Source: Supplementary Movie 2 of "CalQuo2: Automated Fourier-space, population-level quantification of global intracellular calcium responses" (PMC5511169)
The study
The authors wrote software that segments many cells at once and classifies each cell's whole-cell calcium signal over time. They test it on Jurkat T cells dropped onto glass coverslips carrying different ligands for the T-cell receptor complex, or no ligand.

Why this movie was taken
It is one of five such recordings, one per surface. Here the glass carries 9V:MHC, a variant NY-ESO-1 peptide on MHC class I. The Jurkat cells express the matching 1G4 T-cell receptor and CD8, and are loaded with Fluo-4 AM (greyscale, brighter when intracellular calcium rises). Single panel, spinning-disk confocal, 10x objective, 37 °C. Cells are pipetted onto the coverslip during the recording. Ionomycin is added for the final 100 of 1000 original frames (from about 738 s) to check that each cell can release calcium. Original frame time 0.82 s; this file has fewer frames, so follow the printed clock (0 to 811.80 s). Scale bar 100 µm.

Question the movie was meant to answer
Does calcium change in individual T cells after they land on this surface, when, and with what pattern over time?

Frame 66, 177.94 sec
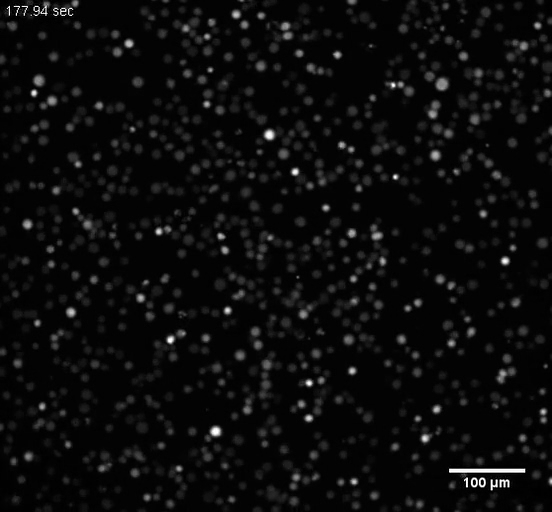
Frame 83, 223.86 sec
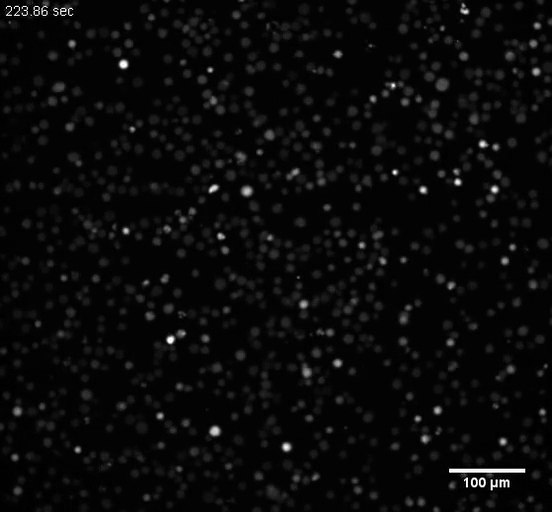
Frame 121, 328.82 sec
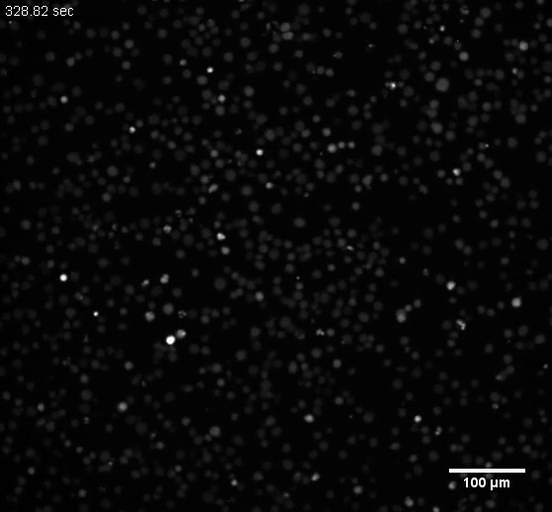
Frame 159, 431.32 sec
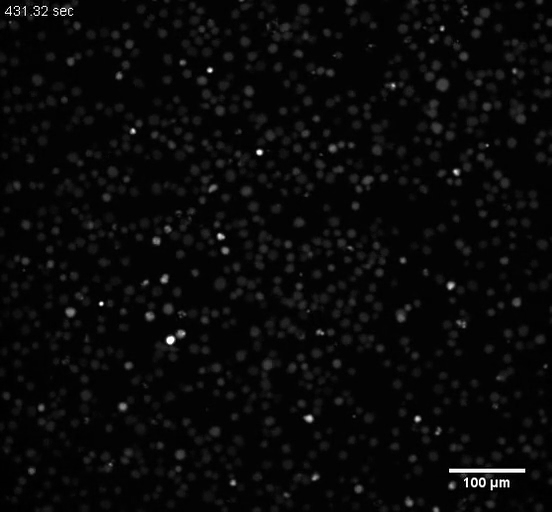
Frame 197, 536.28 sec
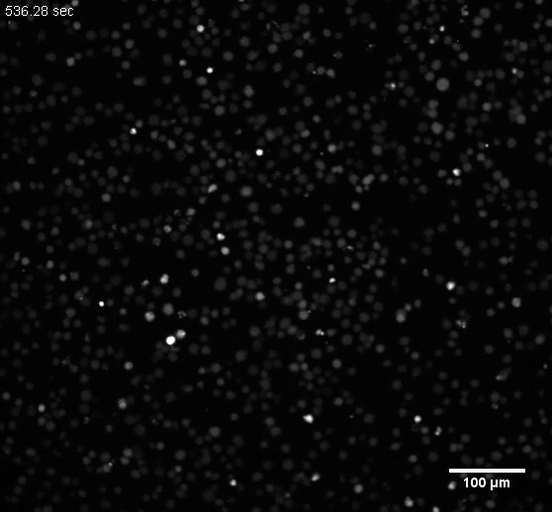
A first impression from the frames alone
A second group of neighbouring cells seems to rise and fall together, so the known pair may not be the only one. Seen in frames: two adjacent cells, roughly a cell diameter apart, are both raised at 275.52 s, at about 322-347 s and at 393.60 s. Both are dim at 369.82 s and again by 414.92 s. A third cell at the end of the row is raised in the same windows but also stays visible between them. The relative heights swap: one is brighter at 275.52 s and the other at 346.86 s, so glare from a single bright cell does not explain it easily. The notes say that, apart from one pair, active cells keep no common timing. Inference: direct coupling, a released signal such as ATP, shared ancestry or a shared patch of ligand could align them. Coincidence remains possible because only sparse frames were compared.

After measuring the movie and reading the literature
Some touching T-cell pairs share calcium bursts
In five recordings, 7 of 75 touching pairs of repeatedly active T cells raised and lowered calcium together, where about 0.5 would be expected by chance, and three of them sat on glass with no stimulus; the pair flagged here is a looser, unproven example and most touching neighbours were independent.

First, what could not be tested: whether any two cells exchange material. No blocker, tracer or high magnification exists here, so every mechanism below is inference. And A-B, the flagged pair, failed the one test in a window the first reader had not chosen (p=0.43).

The row holds two active cells and a bystander. A and B, 10 px (about 13 um) apart and well resolved, share four episodes: frames 102-103, 117-120, 140-141 and 144-145, with quiet spells between. But B fires two large spikes, at 124 and 128, that A does not follow, and A fires at 156 with only a small rise in B. The third cell arrives near frame 109 and holds a flat plateau. Light spill is too small to make the shared spikes. Spike matching favours a link (0.67 against 0.16, p=0.017); frame-to-frame rises do not reach significance in the chosen window (p=0.10). A and B were together from frame 25, turned about 90 degrees at constant spacing, and became active and quiet at similar times. They behave as a doublet that is loosely coupled, or not coupled.

The wider count is clearer. Of 75 touching pairs of repeatedly active cells in all five movies, 7 exceed r=0.7; shuffling positions within each movie gives 0.51 (p=5e-5). Four are strong through repeated bursts: the already known pair here (r=0.88) and three on ligand-free glass (0.89-0.96). The other three, in UCHT1 and OKT3, are weaker evidence, and 4D:MHC gives 0 of 9, although one pair there matches by spikes. From 13 to 20 px it is 2 of 115 against 0.7; from 20 to 40 px, 3 of 602 against 3.9. So sharing is rare (68 of 75 touching pairs do not) and confined to contact. Limits were set after looking, a lower limit gives a smaller excess (8 of 75 against 3.1), and a harsher test gives 3.3% against 1.2%.

Locking on bare glass argues against a shared ligand patch, and the short reach argues against a signal that diffuses widely. Direct coupling is the best fit; sister cells with similar clocks, or a signal confined to the contact, remain possible. Contact since landing does not tell the groups apart, and no partner leads every time.

The source paper classifies cells singly; Figures 1-5 and S1 plot no pairs. Contact-dependent dye transfer between Jurkat cells is published (PMC4741621), so this is a new case of a known kind: calcium timing, in a few pairs. Two-dye mixing with gap-junction and purinergic blockers would decide.

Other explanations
1) Coincidence of two frequent oscillators. A-B: about 50% (two large B spikes without A; independent window p=0.43). For the four strongest pairs together: under 5%.
2) Sister cells or a shared intrinsic clock without a channel: about 25% for the strong pairs. For: those matched are together when first tracked at frame 34. Against: 22 of 31 loosely timed touching pairs in the control were also in contact from the start, so contact at landing does not separate them; repeated locking seems to need continuing coupling (inference). Kinship itself was not observed.
3) Very short-range released signal such as ATP, or mechanical pull at the contact: about 17%. For: cannot be separated from a channel at 10x. Against: no clear excess at 13-40 px.
4) Shared ligand patch: about 3% as a general cause; three of the strong pairs are on ligand-free glass. Not excluded for A-B.
5) Light spill, compression, or one cell split in two: about 3%. Spill is small, the two bodies are resolved, and pairs coming closer than 7.5 px were removed.
6) Focus or global change: about 1%; nearby cells stay flat and the median trace was subtracted.

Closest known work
Nearest, opened (passages): PMC4741621. Jurkat cells pass calcein to touching Jurkat cells, 4.1% after 1 h and 90.6% after 3 h, reduced by gap-junction blockers and by separating the cells. Same: contact-dependent exchange between Jurkat cells. Differs: dye by flow cytometry, no calcium and no timing. What is left as new: shared timing of calcium bursts in a few touching Jurkat pairs, including on ligand-free glass; a channel was not shown here.
PMC3784497, opened (passages): tracks calcium in many T cells and stresses cell-to-cell diversity; no T-T pair timing in the passages returned.
PMC10641176, keyword look-up only, no match: Jurkat calcium oscillations, by its abstract a single-cell mechanism.
PMC11032476, abstract only: gap-junction calcium communities in Drosophila blood development; same kind, other system.
PMC6174351, abstract only: daughter cells stay joined by a bridge before abscission; no calcium.
Six searches of open papers cannot exclude an earlier report.

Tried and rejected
Three-cell rhythm: rejected; C arrives late and stays flat. Shared ligand patch: rejected as a general cause (control movie). Spread beyond contact: no clear excess at 13-40 px. Light spill: too small. B landing later than A: suggested by a fixed-position trace, overturned by tracking. Contact since landing as predictor: did not separate the groups. A constant leader within pairs: not upheld, order reverses. Matched spikes against circular shifts: inflated among distant pairs in UCHT1, where activity falls with time, so position shuffles within each movie were used instead. Frame-difference correlation: only a small excess, and A-B not significant. Checks returned nothing and were rerun as 17 and 18.

